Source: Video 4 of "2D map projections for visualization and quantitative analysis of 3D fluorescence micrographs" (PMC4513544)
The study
The authors present Map3-2D, software that unfolds the surface signal in a 3D fluorescence image stack onto one flat map, as cartographers do with the globe, and test it on vesicles, yeast and mammalian cells.

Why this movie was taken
It tests the software on protein dynamics in 3D over time. A living mouse neuroblastoma N2a cell expresses the endoplasmic reticulum (ER) membrane protein CD3δ-PAmCherry, which becomes red fluorescent where it is photoactivated. Activation was local, on one side of the cell, and continuous. Confocal stacks came from a resonant scanner. Left: apparently the Mollweide map, with the ER signal unfolded around the nucleus. Right: apparently a single Z-layer. Colours are a rainbow intensity scale (purple low, red high), not different markers. The white outlines probably mark the activated region in both views; this is not stated. The printed clock runs from 0 to 270 s, about 5.4 s per frame if evenly spaced. No scale bar.

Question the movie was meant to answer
Where is the activated protein signal in the ER over time, and how do the whole-surface map and the single layer compare?

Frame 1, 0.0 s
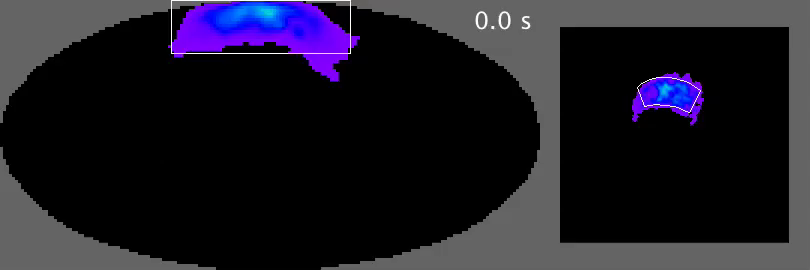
The ER of this N2a neuroblastoma cell is one connected membrane system: sheets and tubules continuous with the nuclear envelope, so that a membrane protein can in principle diffuse from one side of the nucleus to the other without leaving the membrane. CD3δ is a T-cell receptor subunit; in other cells, when made without its partners, it stays largely in the ER and is degraded from there by the proteasome, with the ER ubiquitin ligase gp78 involved [PMC5575403]. Here it carries PAmCherry, which is dark until violet light activates it, essentially irreversibly. Continuous activation on one side therefore makes a lasting local source of visible protein, and the experiment asks how far and by which routes those molecules spread around the nucleus.

At the start, activated CD3δ is still close to its source. It is at low to middling intensity, strongest inside the outlined region, and in the single layer it forms an arc that probably follows the ER around one side of the nucleus. Short arms already extend past the outline, probably because molecules diffused during activation and scanning, although stray activating light could contribute. The rest of the map is dark. ER is presumably present there too, but its CD3δ is not yet visibly activated.

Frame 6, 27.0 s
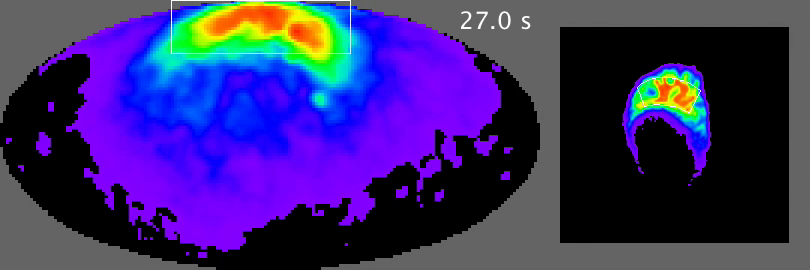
Activated CD3δ is now draining from its source into the surrounding ER and has begun to encircle the nucleus, most simply by diffusion within continuous membrane. In the map, faint signal covers about two thirds of the nuclear surroundings by 27 s and falls off steadily with distance. Its visible edge jumps farthest in the first 5 s, then slows, as expected for diffusion, although this edge is a detection threshold and the leading molecules may be farther ahead. Activating light above and below the focal plane could add some early signal.

The source brightens quickly until about 16 s, then more slowly, probably because outflow and depletion of dark CD3δ increasingly offset activation. Brighter patches growing amid dimmer ER probably mark denser membrane or better-connected routes. In the peripheral ER of COS7 cells, photoactivated membrane protein also spreads unevenly, favouring better-connected regions [PMC10432226].

In the single layer, two arms lengthen around the dark nucleus without meeting; the map also reveals spread over its other faces. A round dim hole stands out inside the activated region by about 11 s while the ER around it brightens, so something there probably contains little ER.

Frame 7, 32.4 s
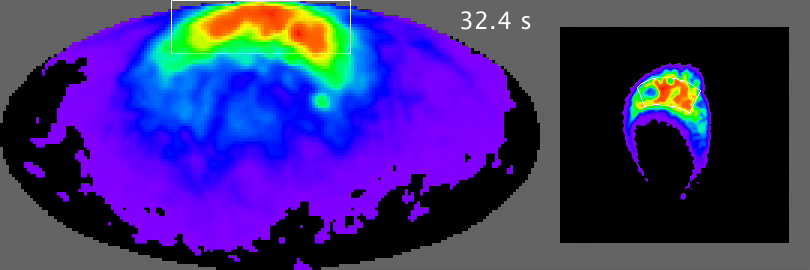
Activated CD3δ keeps spreading outward while its source is still filling. Over these 5 s the activated region gains about 5%, and the ER just beyond it rises by a similar absolute amount but a larger fraction. Because the surrounding membrane covers far more of the map, nearly nine tenths of the map's total gain lies outside the source cap. Most newly converted protein is therefore probably flowing out, but outflow does not yet balance activation, and a shrinking dark pool may also be slowing the rise. The small bright patch just outside the outline stays in place and brightens, which supports a local concentration of ER membrane rather than a moving carrier.

Far from the source, the ragged edge fills in and advances modestly. Isolated specks there come and go near the detection threshold, but the merging of gaps into continuous signal is a real rise. The map's left and right margins represent the same line on the far side of the nucleus, so signal nearing both is converging there. In the single layer, the two arms also curve closer together but have not clearly joined.

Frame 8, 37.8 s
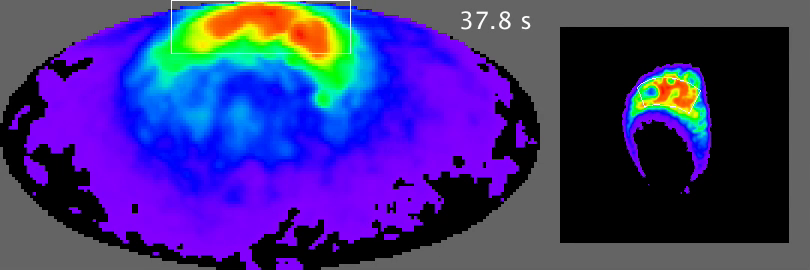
Activated CD3δ is now reaching ER on the far side of the nucleus, while the source gains only a few percent. Much of the previously dark far-side membrane crosses the detection threshold, and patchy signal touches both side margins of the map. Because those margins are one line on the nuclear surface, protein has probably arrived there from both directions. Some spots drop out as others appear, so single gaps and specks mean little; the net filling of large areas is the real change.

Nearer the source, the intermediate zone creeps outward and the membrane between the source and the bright patch beyond the outline rises until the two are joined by a stronger band. This fits protein filling connected ER, though simple brightening of dense membrane would look similar.

In the single layer both arms brighten but do not lengthen, and they remain unjoined. That layer gains less overall than the map does, so most of this interval's visible gain lies on nuclear faces outside it.

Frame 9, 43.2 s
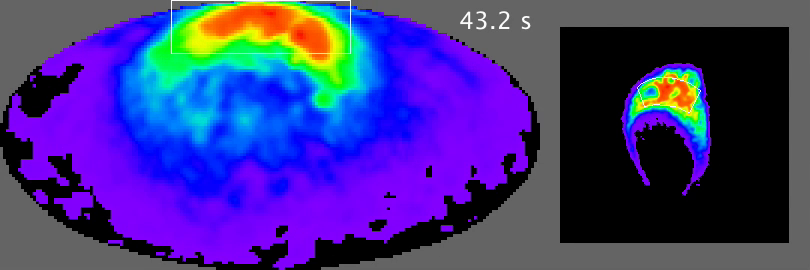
Activated CD3δ keeps filling the ER farthest from its source, now mostly on one flank of the nucleus. There a large dark area closes into nearly continuous signal, too broad a gain for threshold flicker. Membrane toward the opposite pole also fills, leaving most of the remaining dark near that pole and the back of the nucleus. This ordering fits diffusion, with the most distant membrane filling last, although sparse ER there would also stay dark longer.

The other flank is mixed: some gaps fill, but another reopens near the back. Protein is unlikely to have left so quickly, so this signal is probably still hovering at the detection limit, and arrival from both directions remains tentative.

The source barely changes while its surrounding ER rises a little, consistent with outflow nearly matching activation. In the single layer both arms thicken and lengthen slightly around the nucleus, but a gap remains between their tips.

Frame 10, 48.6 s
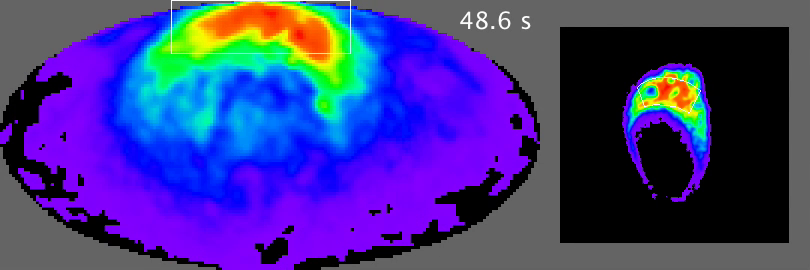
Activated CD3δ now reaches the ER at the far end of the nucleus, opposite its source, and all but encircles it in the single layer. The two arms, which ended well short of each other 5 s ago, now extend around that end as a thin, broken rim. In the map, the membrane near the opposite pole also fills substantially, so both views support arrival there. This is most simply explained by diffusion around both sides through connected ER. The abrupt closure probably reflects faint protein crossing the detection threshold together along the rim, rather than two fronts racing to meet.

At the back of the nucleus, some inner gaps close while signal near the map's margins breaks up, so that membrane still hovers at threshold.

The source stays near its plateau, while the ER just beyond it brightens in uneven streaks, one extending from the earlier bright patch. These probably mark denser or better-connected membrane, though ER rearrangement could contribute.

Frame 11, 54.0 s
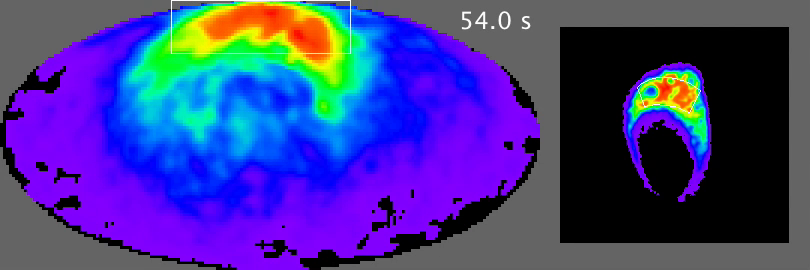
Activated CD3δ now fills most of the ER at the back of the nucleus on one flank, where a broad dark border shrinks to a thin strip and a few isolated holes. So large and coherent a gain is more than threshold flicker and fits diffusion still delivering protein to the most distant membrane. The opposite flank, toward the far pole, lags: some gaps close, but others open or enlarge, so protein there is still hovering near the detection limit. Unequal path lengths or sparser ER could explain the asymmetry.

In the single layer, the thin rim at the far end of the nucleus has broken open again, so the near-encirclement I noted at 48.6 s was at least partly threshold flicker.

The source holds its plateau, while the intermediate zone broadens and evens out, mainly on the flank now filling at the back. Patches of dimmer membrane persist close to the source, probably reflecting sparser or less well-connected ER.

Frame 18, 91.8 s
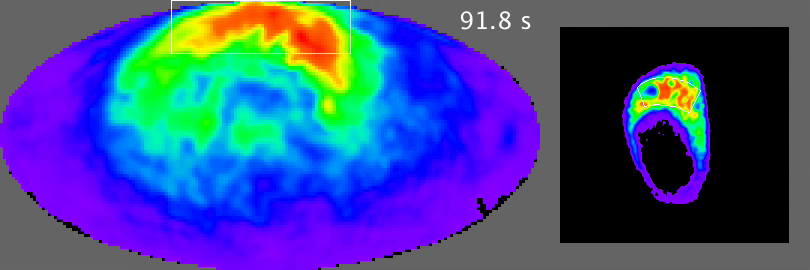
Activated CD3δ has now spread around the whole nucleus, and it is building up there rather than just arriving. In the map, most remaining dark patches at the back and far pole close by about 65 s and nearly all by 81 s. In the single layer, the arms nearly meet at the far end at 65 s but part again at 70 s. Thin links join them at 76–81 s, and by 86 s the rim is continuous and thickening. Because it then stays closed through 92 s, this encirclement, unlike the earlier near-closures, is real. One small gap reopens at the back of the map, where protein is still near the detection limit.

The intermediate ER gains most: its zone creeps toward the far pole, and patches on one flank brighten and merge with the source. Dimmer membrane among them persists, so local ER density or connectivity probably shapes the pattern.

The source reaches its highest level in the map at about 86 s. In the single layer it has already slipped about 6% below its peak near 45–54 s, perhaps through dark-pool depletion or bleaching. Distant ER is still gaining, so redistribution is not finished.

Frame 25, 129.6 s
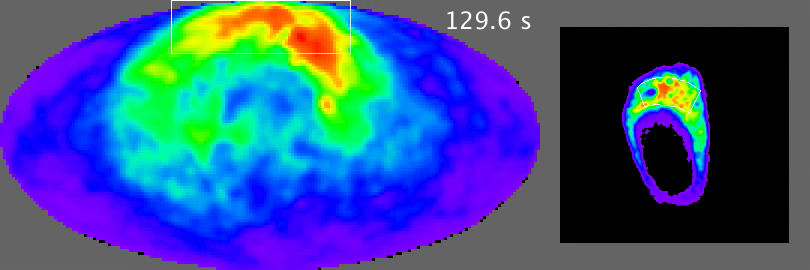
Activated CD3δ is now evening out around the nucleus: distant ER keeps gaining while the source starts to lose signal. The last sizeable dark patch at the back closes by about 103 s, and that membrane then rises gradually above the detection limit. Along the flanks and toward the far pole, the next intensity level creeps outward with a ragged, fluctuating edge. This slow, broad rise fits continued diffusion down a shallower gradient.

The source dims by about 5% in both views, and its area of peak intensity shrinks by about a third in the map and by two thirds in the single layer. The loss is uneven: the weaker part and middle of the source decline while its strongest flank holds. Outflow and bleaching together now exceed new activation, probably because dark CD3δ is running down.

The dim area near the source persists without net gain, ringed by brighter membrane, even as far more distant ER fills. That now favours sparse ER there over mere delay, although poor connections remain possible. The bright patch beyond the outline stays put and still brightens, consistent with denser membrane. In the single layer, the rim around the far end stays closed, and both arms brighten along the nucleus.

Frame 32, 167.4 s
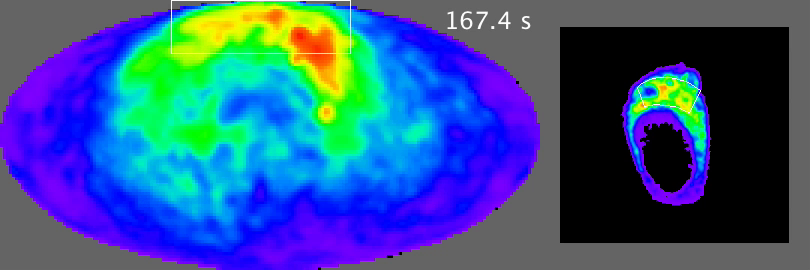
Activated CD3δ is still redistributing from source to distant ER, and the source is losing signal in both views, about 4% in the map and 13% in the single layer. In the map, the peak band inside the outline breaks into smaller patches, most clearly by 167.4 s; in the single layer, the peaks shrink steadily. Meanwhile the lowest-intensity areas on both flanks and toward the far pole contract, with ragged edges. This opposite trend fits outflow exceeding new activation as dark CD3δ is used up. Uniform bleaching alone would not raise distant ER, although extra bleaching at the source could contribute.

The gradient flattens unevenly. The strongest flank of the source does not dim, and the bright patch beyond it holds its brightness, again favouring dense membrane or slower exchange there. In the single layer, the dim hole inside the activated region persists and enlarges somewhat, despite bright ER around it. Protein that spreads this far should fill connected membrane there, so an organelle that excludes ER probably occupies it.

Both views show the distant gain: signal around the far end of the nucleus rises by more than a quarter in the layer's thin rim and by about a third in the most distant part of the map. The stretches of the arms nearest the source dim along with it.

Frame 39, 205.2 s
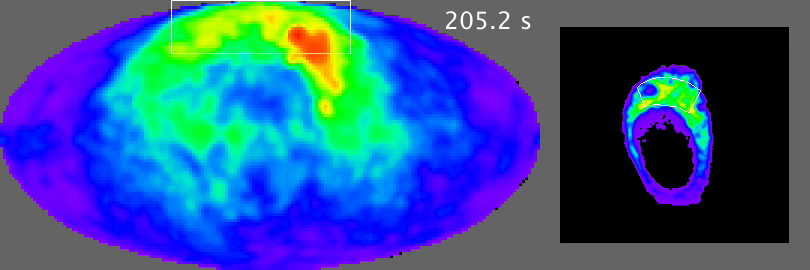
Activated CD3δ keeps draining from its source, but most mapped ER no longer gains. In the single layer the peak-intensity patches fade until essentially none is left by 205.2 s. In the map the weaker part of the source dims, while its strongest flank shrinks only slightly. The bright patch beyond the outline dims by only a few percent, so it still fits dense membrane or slower exchange.

The gain is now confined to the most distant membrane: the far pole rises, and the thin rim at that end of the single layer gains about a fifth. ER nearer the source falls on both flanks, and one flank that had filled toward the back loses signal as well. The signal summed over the whole map peaks at about 173 s and then begins to fall. Diffusion only moves protein around, so the falling total points to visible protein being lost, probably by bleaching, although movement out of the mapped shell, ER rearrangement or a small focus shift could contribute. In other cells the 405 nm light that activates PAmCherry also bleaches it [PMC13399135].

The dim hole within the activated region persists and deepens, again favouring an ER-free organelle. The farthest ER still gains as the source falls, so redistribution is not finished.

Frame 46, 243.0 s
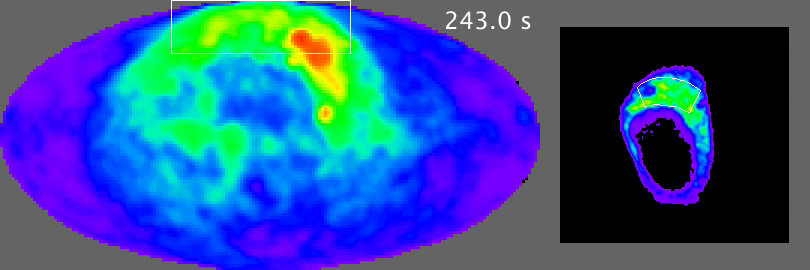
The cell's visible CD3δ is now falling overall, and little of it is still moving outward. The source drops a further 10% in the map and 6% in the single layer, about as fast as before, and its brighter patches fade into a more uniform level. Signal over the whole map falls about 5% more. Only the farthest membrane resists: the far pole and the thin rim at that end of the nucleus hold or gain slightly, which fits a trickle down a shallow gradient. At the back of the nucleus signal falls, so delivery there no longer makes up for the loss. Since redistribution cannot lower the total, bleaching probably accounts for much of the fall, with a shrinking dark pool supplying too little new protein to replace it. Loss from the mapped shell remains possible.

The strongest flank and the bright patch beyond the outline persist, falling much less than the weaker part of the source. The dim area between the bright flanks also holds, favouring stable differences in ER density.

The single layer shows much thicker ER on the source side, so a difference in brightness alone cannot show that mixing is incomplete: even fully mixed protein would look brighter there.

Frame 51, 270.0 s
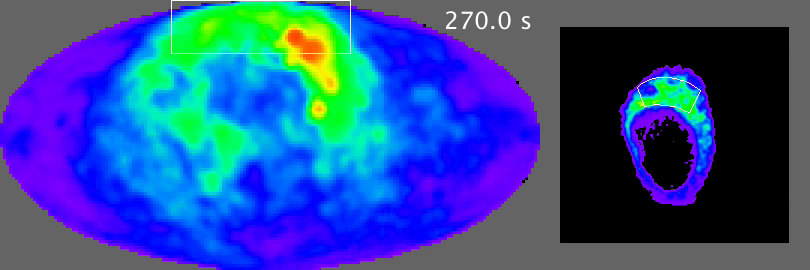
Activated CD3δ ends the movie spread all around the nucleus, with the source and the total still falling and only the far end still gaining. In the single layer, the last brighter patches inside the outline have nearly gone by 270 s; in the map, the weaker part of the source dims again. On the flank beyond the bright patch, the intermediate zone pulls back while dimmer ER farther out gains slightly. The thin rim at the far end of the nucleus stays closed and brightens by about a fifth, and the far pole of the map edges up. That fits continued slow delivery to the most distant membrane on top of an overall loss, probably bleaching, though a small ER or focus shift could contribute. Scattered signal along the nuclear edge flickers at threshold.

The strongest flank, the bright patch and the dim hole all persist. Dense or ER-free regions explain this most simply, but a less mobile pool of CD3δ could also hold the bright sites. Without a marker for total ER, the movie cannot separate these or show whether mixing is complete. The map best shows encirclement and uneven spread; the single layer shows ER thickness and the hole.

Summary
The ER of this N2a cell is a membrane network continuous with the nuclear envelope, so CD3δ-PAmCherry can spread around the nucleus without leaving the membrane. Continuous local activation created a source of visible protein. At 0 s it lay mostly within the outlined region. By 27 s faint signal covered about two thirds of the mapped nuclear surroundings, falling off with distance. The source brightened quickly until about 16 s, then ever more slowly, peaking near 45–54 s in the single layer and 86 s in the map. The far side filled patchily from about 38 s, and the map was almost completely covered by 76–81 s. In the layer, near-closures at 48.6 and 65 s reopened, and lasting encirclement came between about 76 and 86 s. Distant ER then kept gaining while the source lost signal. Whole-map signal peaked at about 173 s and then fell by about 14% on the displayed scale, so some visible protein was probably bleached as well as redistributed. At the end only the far end still gained, and an uneven pattern remained. Diffusion through connected ER explains the spread most simply, but the movie does not measure it directly.

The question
The movie answers this partly. It clearly shows where activated protein was detectable: near the source at 0 s, over much of the nuclear surroundings but with far-side gaps at 37.8 and 54.0 s, and around the nucleus at 167.4 and 270.0 s. At 37.8 s the single layer shows only a crescent, while the map reveals spread over other faces. The layer also exaggerates the source's decline: it loses nearly half its peak signal by 270.0 s, the map's source only about a quarter, because the map includes a strong flank that the layer does not show. The layer, however, shows ER thickness and an internal hole that the map flattens away. Both views show the late gain at the far end. Threshold, bleaching, stray activation and the lack of a total-ER marker leave mixing, true arrival times and diffusion rate unresolved.

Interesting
First, a bright patch just beyond the activated region stays nearly in place from about 20 to 270 s, alongside a persistent strong flank. The patch brightens until about 150–180 s, long after the weaker source has begun to fade, and then loses little. These could be dense ER, slowly exchanging ER or less mobile CD3δ. I am confident they persist but not of the cause. A second-colour total-ER marker would separate density from enrichment, and photobleaching the patch would test mobility.

Second, a dim hole persists inside the activated region in the single layer from about 11 s to the end, despite bright ER around it. An ER-excluding organelle is likely, with moderate confidence; organelle dyes or correlative electron microscopy could identify it.

Third, the source fades although activation reportedly continues. Until about 173 s the map as a whole still gains, so outflow and depletion of dark protein can explain the fading; afterwards the total falls too, which redistribution alone cannot do. Bleaching is the likeliest cause, with moderate confidence, since 405 nm light both activates and bleaches PAmCherry in other cells [PMC13399135]; loss from the mapped shell is the main alternative. Summing signal through the whole cell, with a uniformly activated bleaching control, would test this. Photoactivating the whole cell afterwards would show how much dark protein remained.

